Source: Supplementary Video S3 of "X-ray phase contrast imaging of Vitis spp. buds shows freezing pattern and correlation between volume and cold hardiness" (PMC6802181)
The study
The authors use synchrotron X-ray phase contrast imaging on buds of three grapevine species, with 3D scans for bud shape during loss of cold hardiness and 2D time-lapse during cooling.

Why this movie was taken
It is one of three cooling time-lapses, one per species; from file order and the printed times and temperatures this should be Vitis vinifera 'Riesling' (the file itself does not name the species, and the days of warming before imaging are not stated). A single bud on a piece of cane is cooled by a cold nitrogen gas stream from the top at about 40 °C per hour. There is no stain: grey levels are an X-ray projection through the whole bud, without depth resolution. A needle thermocouple (dark rod) is inserted in the bud. Clock in min:s, 00:00 to 45:13; temperatures are printed in red and blue boxes (the difference between them is not explained). Original images 1 s exposure, 0.56 Hz, 2 µm pixels; the movie appears subsampled; no scale bar. Stacks were aligned to correct slow drift; scratches in the crystal used in the imaging setup can add marks that are not bud structures.

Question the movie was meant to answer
Does anything in the bud move or change during cooling, and if so when, where and for how long?

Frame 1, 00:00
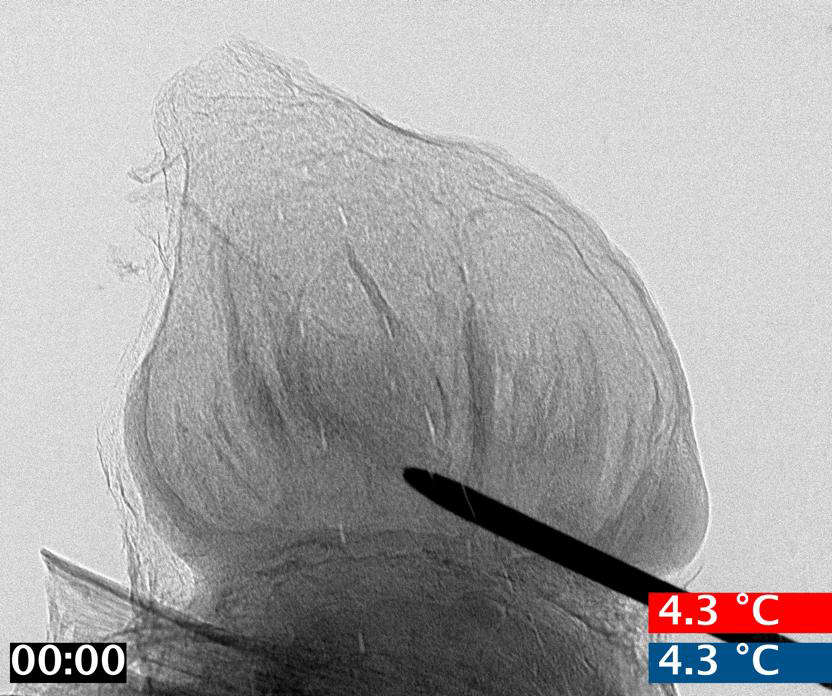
This is a grapevine compound bud, probably Riesling: a primary shoot in miniature, usually flanked by smaller secondary and tertiary buds, all seated on a cushion of cane tissue. Overlapping scales enclose it, and their edges run up the flanks to the tip, where loose fibres are probably bud wool. The streaked, curved layers inside are probably folded leaf primordia and inner scales around the short axes, though the projection superimposes them. The denser lobe low on the flank beside the thermocouple could be a scale base or a lateral bud.

From other work, grape buds survive winter by deep supercooling. Water in the primordia stays liquid well below 0 °C while ice forms first outside the cells, in scales or cane, and the primordia die when ice finally forms inside their cells. Warming erodes this ability. Cooling will test whether freezing displaces tissue, where that starts, and whether it comes as one burst or spreads slowly.

At 4.3 °C on both readouts the bud is above freezing, so its water should be liquid. The scales fit closely over the body, giving a baseline outline, with the thermocouple tip near the bud's base. Short bright dashes are probably crystal scratches, not ice.

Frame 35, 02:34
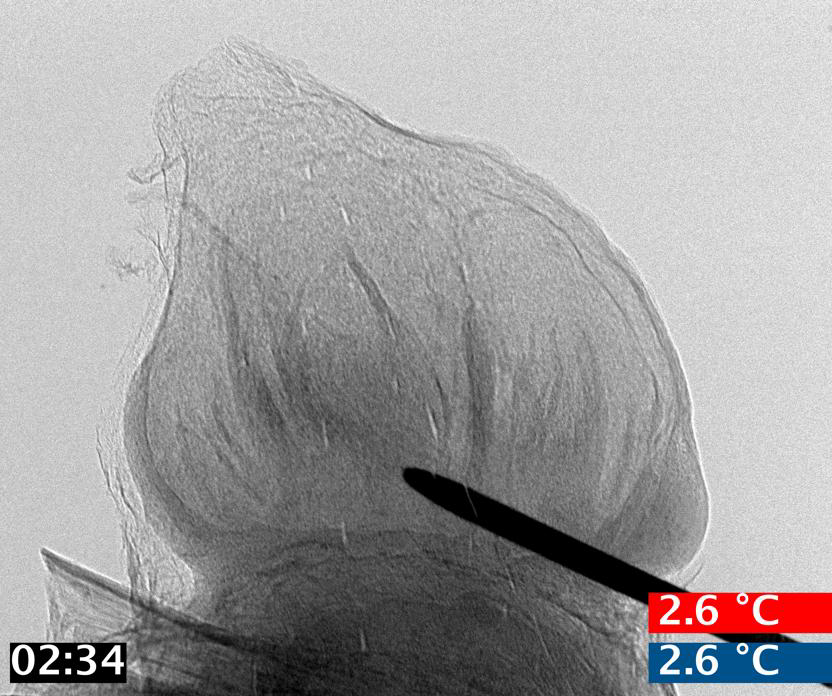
The bud does not visibly change as it cools from 4.3 to 2.6 °C, a steady fall of about 40 °C per hour. The scales keep their fit over the body, the folded layers inside hold their spacing, and the loose fibres along the flank stay in place. The slight overall shift in grey is no larger than frame-to-frame flicker.

This stillness is expected: above 0 °C no ice can form, so no expansion from freezing is possible. Shrinkage of the bud from cooling or drying in the nitrogen stream is at most about 0.01% of its width so far, too small to separate from noise, though it could add up as cooling continues. Neither the gas stream nor the inserted thermocouple shakes the tissue. An abrupt later displacement can therefore be judged against a quiet baseline. At this rate the bud should reach 0 °C in about four minutes, but its water will probably supercool, so freezing need not begin there.

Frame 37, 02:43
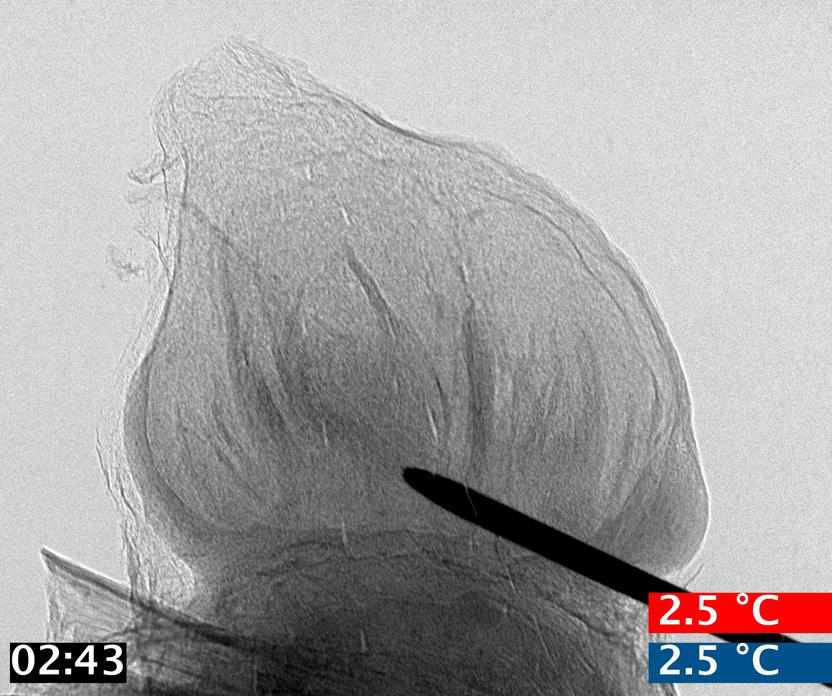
The bud stays unchanged over these nine seconds, still unfrozen as it cools from 2.6 to 2.5 °C. The scales remain closed over the primordia, the folded layers keep their spacing, and even the fine, weakly anchored fibres beside the tip hold their shape and position. Those fibres should be among the first parts to stir if the scale beneath them shifted or the gas stream shook the bud, so their stillness strengthens the quiet baseline.

One earlier conclusion needs narrowing: because the images were aligned to remove slow drift, the baseline rules out visible movement of parts relative to each other, but not a slow shift of the whole bud. The thermocouple also reports only near its tip, low in the bud. The outer scales, cooled directly by the gas, are probably somewhat colder, so they could pass 0 °C before the readout does.

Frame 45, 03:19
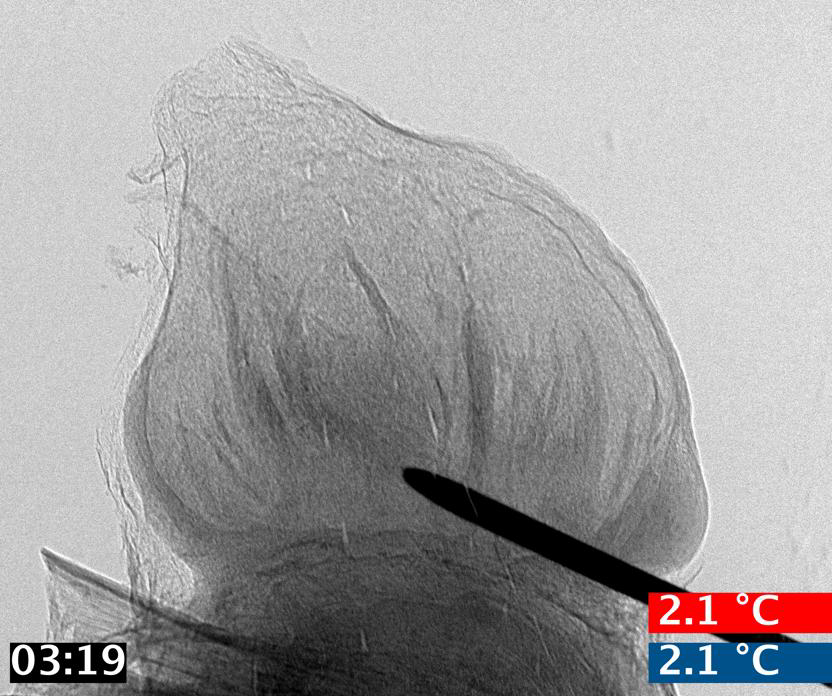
The bud still does not visibly change as it cools from 2.5 to 2.1 °C over 36 seconds. The scales stay pressed against the body, the folded layers keep their spacing down to the cushion, and the fibres along the flank hold their positions relative to the scale edge. Slight differences in tissue grain are no larger than the flicker between neighbouring frames, and faint marks appearing in the open air beside the bud are probably image background, not frost.

The temperature record agrees: it falls smoothly at about 40 °C per hour, with no pause or rise of the kind heat from freezing water would cause near the thermocouple. The tissue there is simply losing heat with its water still liquid, as expected above 0 °C. This gives a second, thermal baseline, though a small freezing event in a distant outer scale might release too little heat to register at the thermocouple.

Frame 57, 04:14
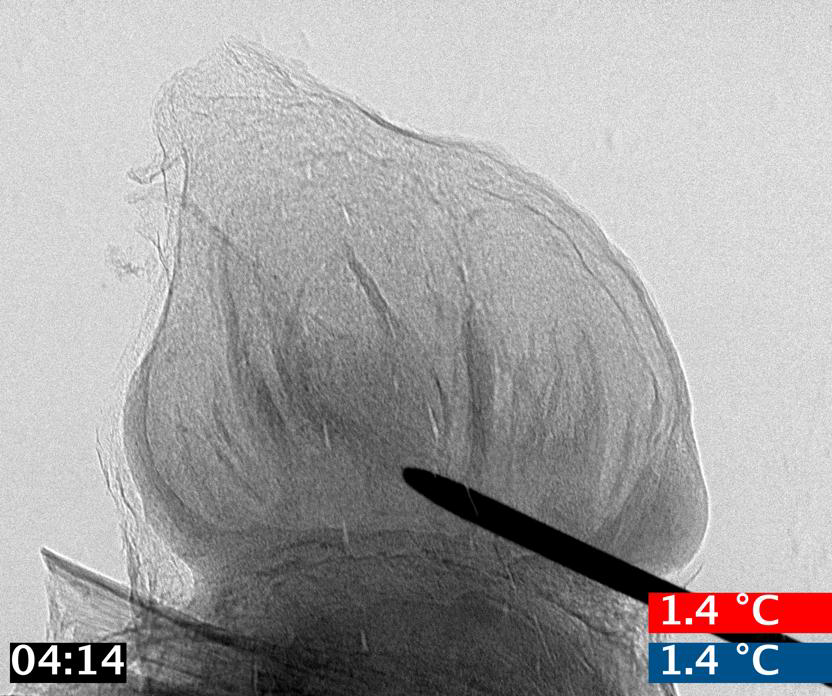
The bud remains unfrozen and still as it cools from 2.1 to 1.4 °C over 55 seconds. The scales keep their fit, the folded layers hold their spacing around the thermocouple and above the cushion, and the fine fibres beside the upper flank stay put relative to the scale edge. Small changes in grey and grain come and go between neighbouring frames, so they are not evidence of water moving or tissue swelling.

The temperature falls without a pause, at about the earlier rate given the rounding, so nothing suggests freezing heat near the tip. Living cells could hardly reshape the bud in under a minute in any case, since cold acclimation takes hours to days in other plants. The stillness therefore says nothing about how hardy this bud is. Dissolved sugars and salts in the primordia should also put their own melting point somewhat below 0 °C, adding to any supercooling.

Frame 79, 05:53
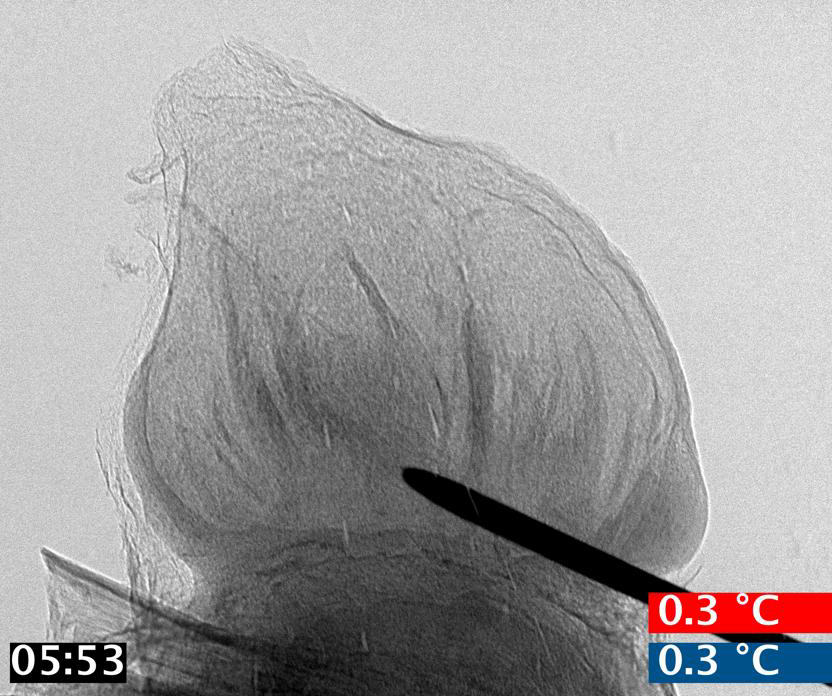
The bud stays, by its temperature, unfrozen as it cools from 1.4 to 0.3 °C over 99 seconds. The scales keep their fit, the folded layers hold their spacing above the cushion, and the fibres beside the upper flank keep their shape. Its outline has narrowed by about 0.05% since the start, too little to see by eye; thermal contraction or drying in the gas stream could explain that without ice. The tissue near the thermocouple loses heat steadily at about 40 °C per hour, so it should reach 0 °C in roughly half a minute.

That point only makes ice possible. Freezing also needs a nucleus, and in other woody plants ice often starts several degrees lower, on nucleators in the bark or on the surface. Here the inserted thermocouple could itself act as one, or could have released sap that freezes early, so a first change around it would need cautious reading. Because ice is only about 8% less dense than water, freezing in place might barely alter X-ray absorption; displaced tissue would probably be the clearer sign.

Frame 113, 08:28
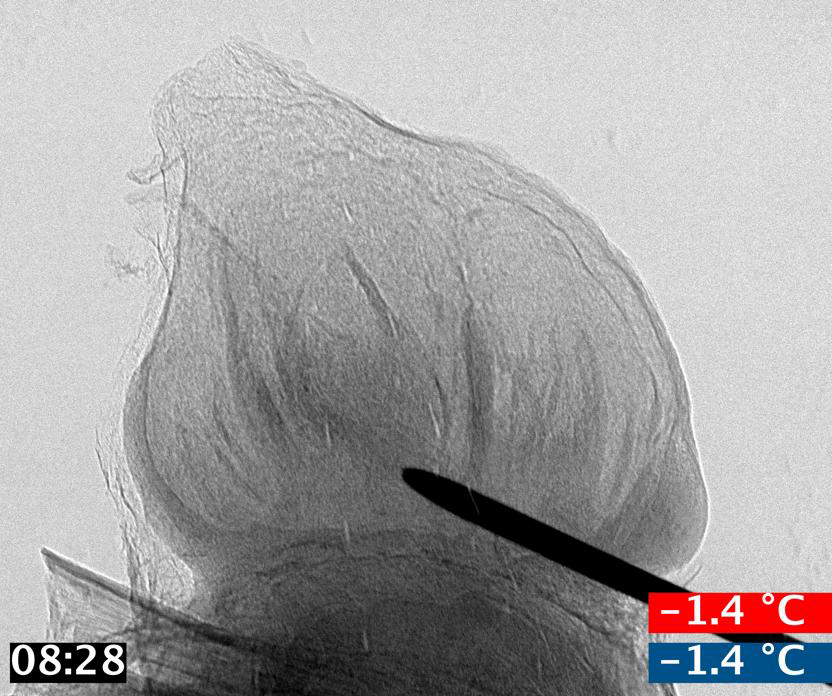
The bud passes 0 °C at about 06:21 and reaches −1.4 °C with no visible sign of freezing. The scales stay pressed to the body, the lobe low on the flank keeps its outline and inner streaks, and the folded layers hold their spacing even around the thermocouple, so the needle has not visibly triggered ice there.

The water is probably still liquid, for two different reasons. Dilute water in cell walls and xylem should melt close to 0 °C, so if liquid it is now slightly supercooled and waiting for a nucleus. Sap inside the primordia may not yet be supercooled, since about 0.75 osmol/kg of solutes would put its melting point near −1.4 °C.

The readouts fall steadily at about 40 °C per hour. Earlier notes took them as tissue temperature, but their source is not stated; if they track the gas stream, the lack of a pause is weaker evidence. A small, non-displacing ice patch remains possible.

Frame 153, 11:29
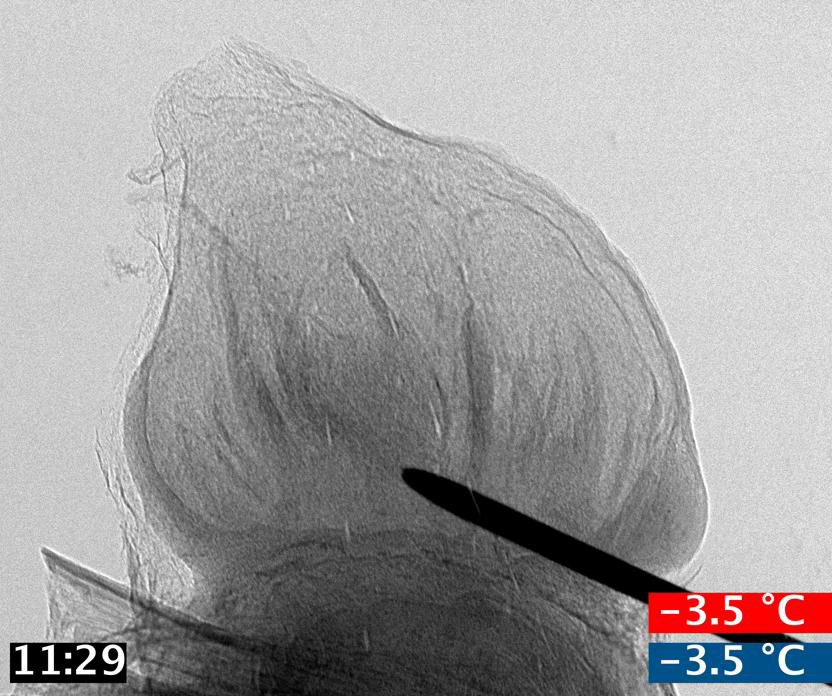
The bud cools from −1.4 to −3.5 °C over three minutes without visible freezing, so its extracellular water is probably supercooled by a few degrees and still lacks an effective ice nucleus. The scales keep their fit, the folded layers hold their order down to the cushion, and the fibres beside the upper flank stay attached in the same positions. The readouts still fall at about 40 °C per hour, with no pause.

The stakes of nucleation have risen. Ice at −3.5 °C would have a water potential near −4 MPa, so it could pull water from any connected cells whose sap holds less than about 1.9 osmol/kg of solutes. The primordia's sap is probably more dilute than that, and so now supercooled too. The only shrinkage is a steady one, about 0.1% of bud width since the start. It began above 0 °C and did not speed up at the melting point, so it fits thermal contraction or drying better than ice drawing water out. Slow withdrawal or a small ice patch could still escape notice. In other studies of grape buds, extracellular freezing often begins several degrees lower.

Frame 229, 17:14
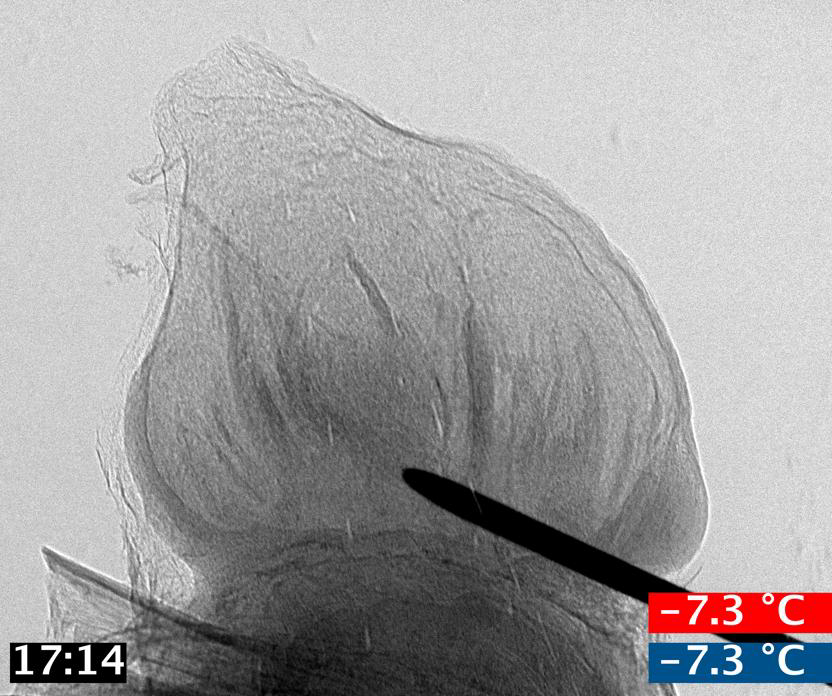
The bud cools from −3.5 to −7.3 °C over almost six minutes without any displacement that would reveal freezing, so the primordia probably remain supercooled. The scales stay closed and the folded layers keep their spacing, while the groove between bud and cane, with its fibres, holds its shape. The readouts fall evenly at about 40 °C per hour. The cane tissue below the cushion may look slightly more streaked, but nothing there moves, so this is at most a weak hint of ice.

In other grape studies, ice outside the cells often forms between about −5 and −10 °C, so cane or scales could now freeze without tissue moving. If they have, poorly connected xylem or a drier base may be keeping ice from the primordia, though this movie cannot show that barrier. Grape buds that have lost much hardiness can die near this temperature, so the stillness weakly suggests some supercooling capacity remains.

The bright dashes shift together relative to the tissue, supporting their identification as crystal scratches.

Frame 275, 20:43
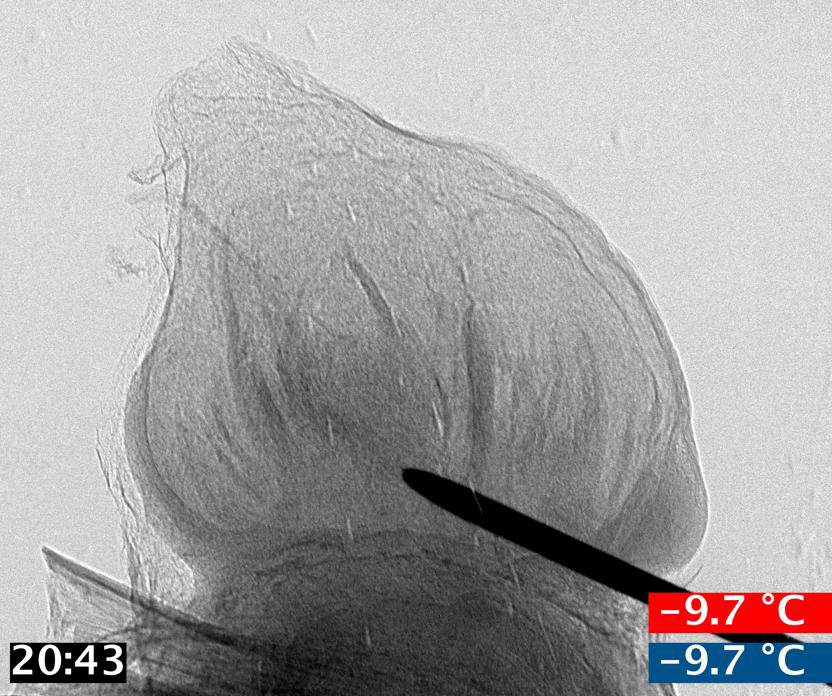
The bud cools from −7.3 to −9.7 °C in about three and a half minutes with no abrupt displacement to mark freezing, so water in its primordia probably remains supercooled. The folded layers keep their order, the scales stay closed, and the fibres on the upper flank keep their places. The cane looks no more streaked than before, which weakens the earlier hint of ice there.

Ice at −9.7 °C would have a water potential near −12 MPa. Cells starting at about 1 osmol/kg and freely connected to it would eventually lose roughly four-fifths of their osmotically active water, and the layers should shrink strongly. The bud has instead narrowed by only about 0.16% in all, at a slow rate that started before any ice was possible. That argues against rapid, free drainage, but cannot distinguish a bud with no ice from one whose ice in scales or cane is kept apart from the primordia by a barrier or slow water flow. Both readouts still fall without a pause. The absence of frost on the fibres says little, because the nitrogen stream is probably dry.

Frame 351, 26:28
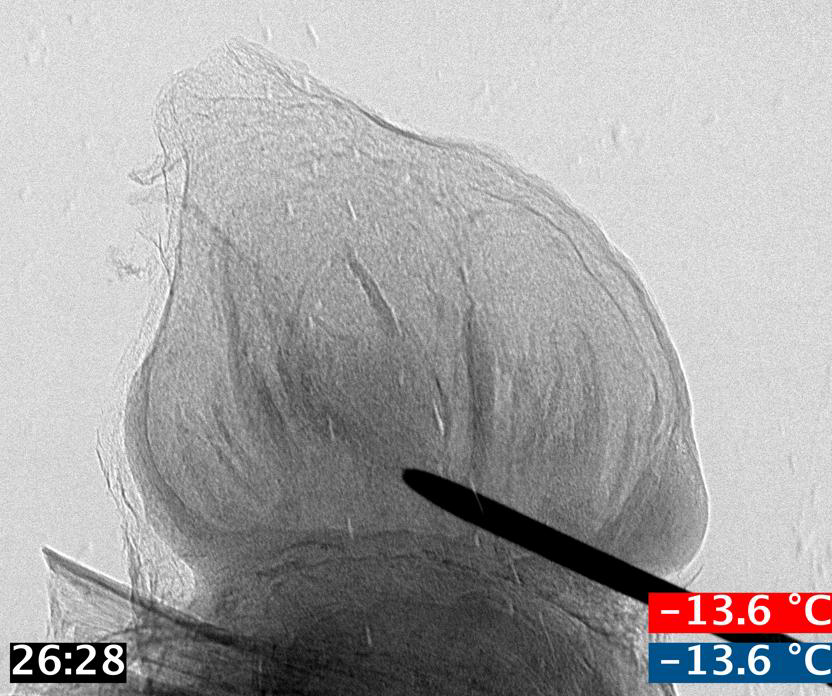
The bud cools from −9.7 to −13.6 °C in just under six minutes, again with no abrupt tissue displacement, so its primordia probably still hold deeply supercooled water. The folded layers keep their order, the scales stay closed, and the fibres beside the upper flank keep their shape. The whole bud continues to contract, now by about 0.2% of its width since the start; this slow, even shrinkage needs no ice. Both readouts fall evenly at about 40 °C per hour.

The lack of a burst now argues more strongly that this bud has kept some hardiness, since fully deacclimated grape buds usually freeze well above this temperature. The inference remains provisional: no freezing event has yet been seen here, so it is not certain that one would move tissue visibly.

The cooling rate also matters. Freezing tests on grape buds often cool at about 4 °C per hour, so this bud has had roughly a tenth of the time to nucleate ice or lose water to ice elsewhere. Cold also makes water more viscous and membranes less permeable. Slow dehydration could contribute to the contraction, but simple thermal shrinkage and drying in the gas would look the same.

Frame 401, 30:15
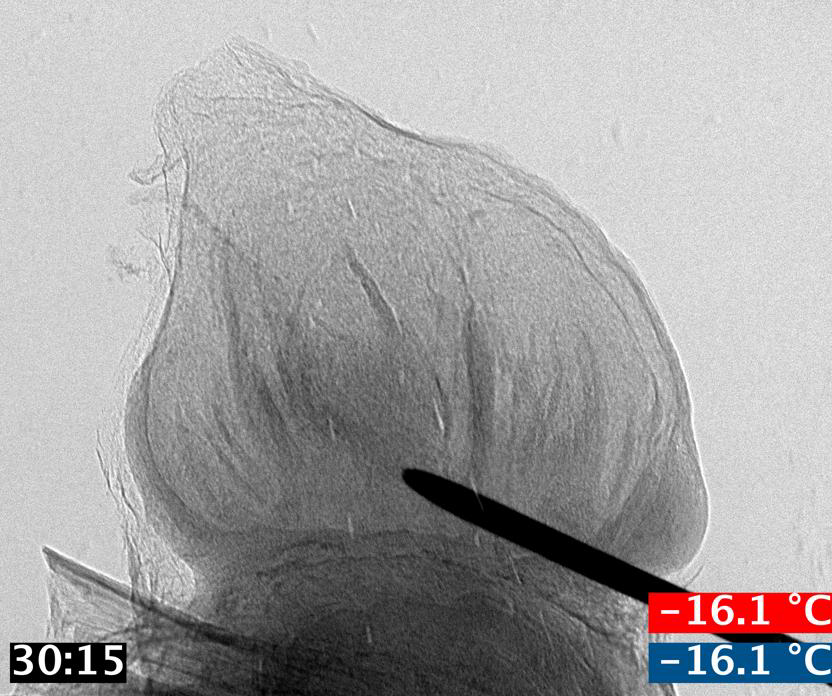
The bud cools from −13.6 to −16.1 °C in just under four minutes and still shows no displacement that would mark freezing, so the primordia probably remain supercooled. Their folded layers keep the same spacing, and the scale edge and its fibres hold their relative positions.

Water without any nucleator could in principle stay liquid to nearly −40 °C. The primordia's limit is therefore probably set by a nucleator inside them or by ice entering from scales or cane, and neither has visibly breached them yet. Each further degree makes weaker nucleators effective, and deeper supercooling should make ice spread faster once it starts.

The readouts deserve more caution: both stay identical and have followed nearly one straight line since 0 °C. Two independent sensors would seldom agree so closely, so they may share one source or report the programmed gas temperature. If so, the bud could be slightly warmer than printed, and the missing heat pulse says little about ice.

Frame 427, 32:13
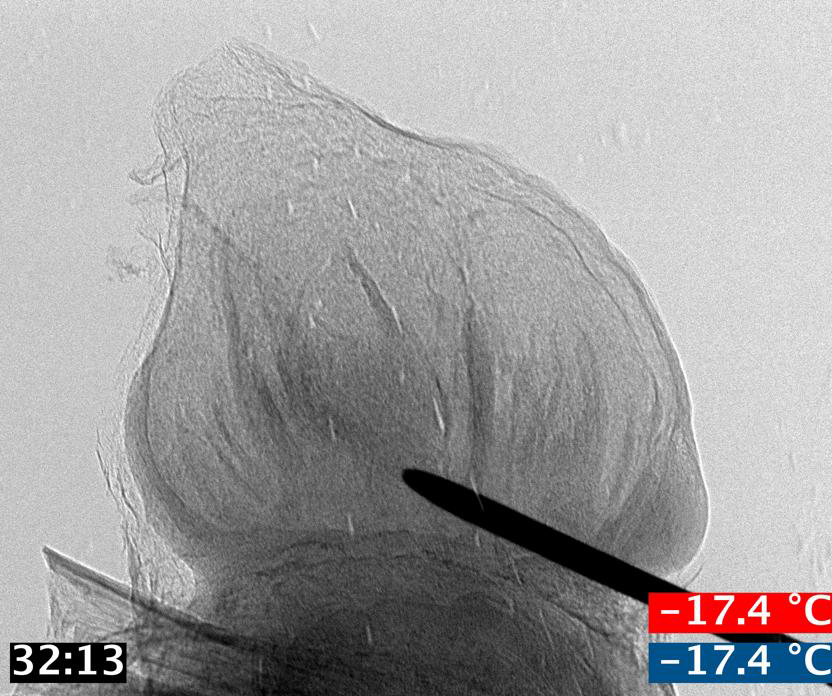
The bud cools from −16.1 to −17.4 °C in about two minutes with no visible displacement, so its primordia probably remain supercooled. The folded layers keep their spacing, the scales stay closed and the fibres beside the upper flank keep their shape, with no brief movement and recovery apparent along the way. The printed temperatures continue at about 40 °C per hour.

Supercooling this deep shapes what freezing would look like. Ice entering the primordia now could spread quickly, but its latent heat would warm the tissue toward its melting point after only about a fifth of the water had frozen. The rest could freeze only as the gas stream removed that heat. Any displacement might therefore start abruptly and continue more slowly, even if nucleation were instantaneous. Other studies put the lethal freezing of hardy Riesling buds in midwinter several degrees lower still, so continued stillness here is plausible for a bud that has lost only part of its hardiness.

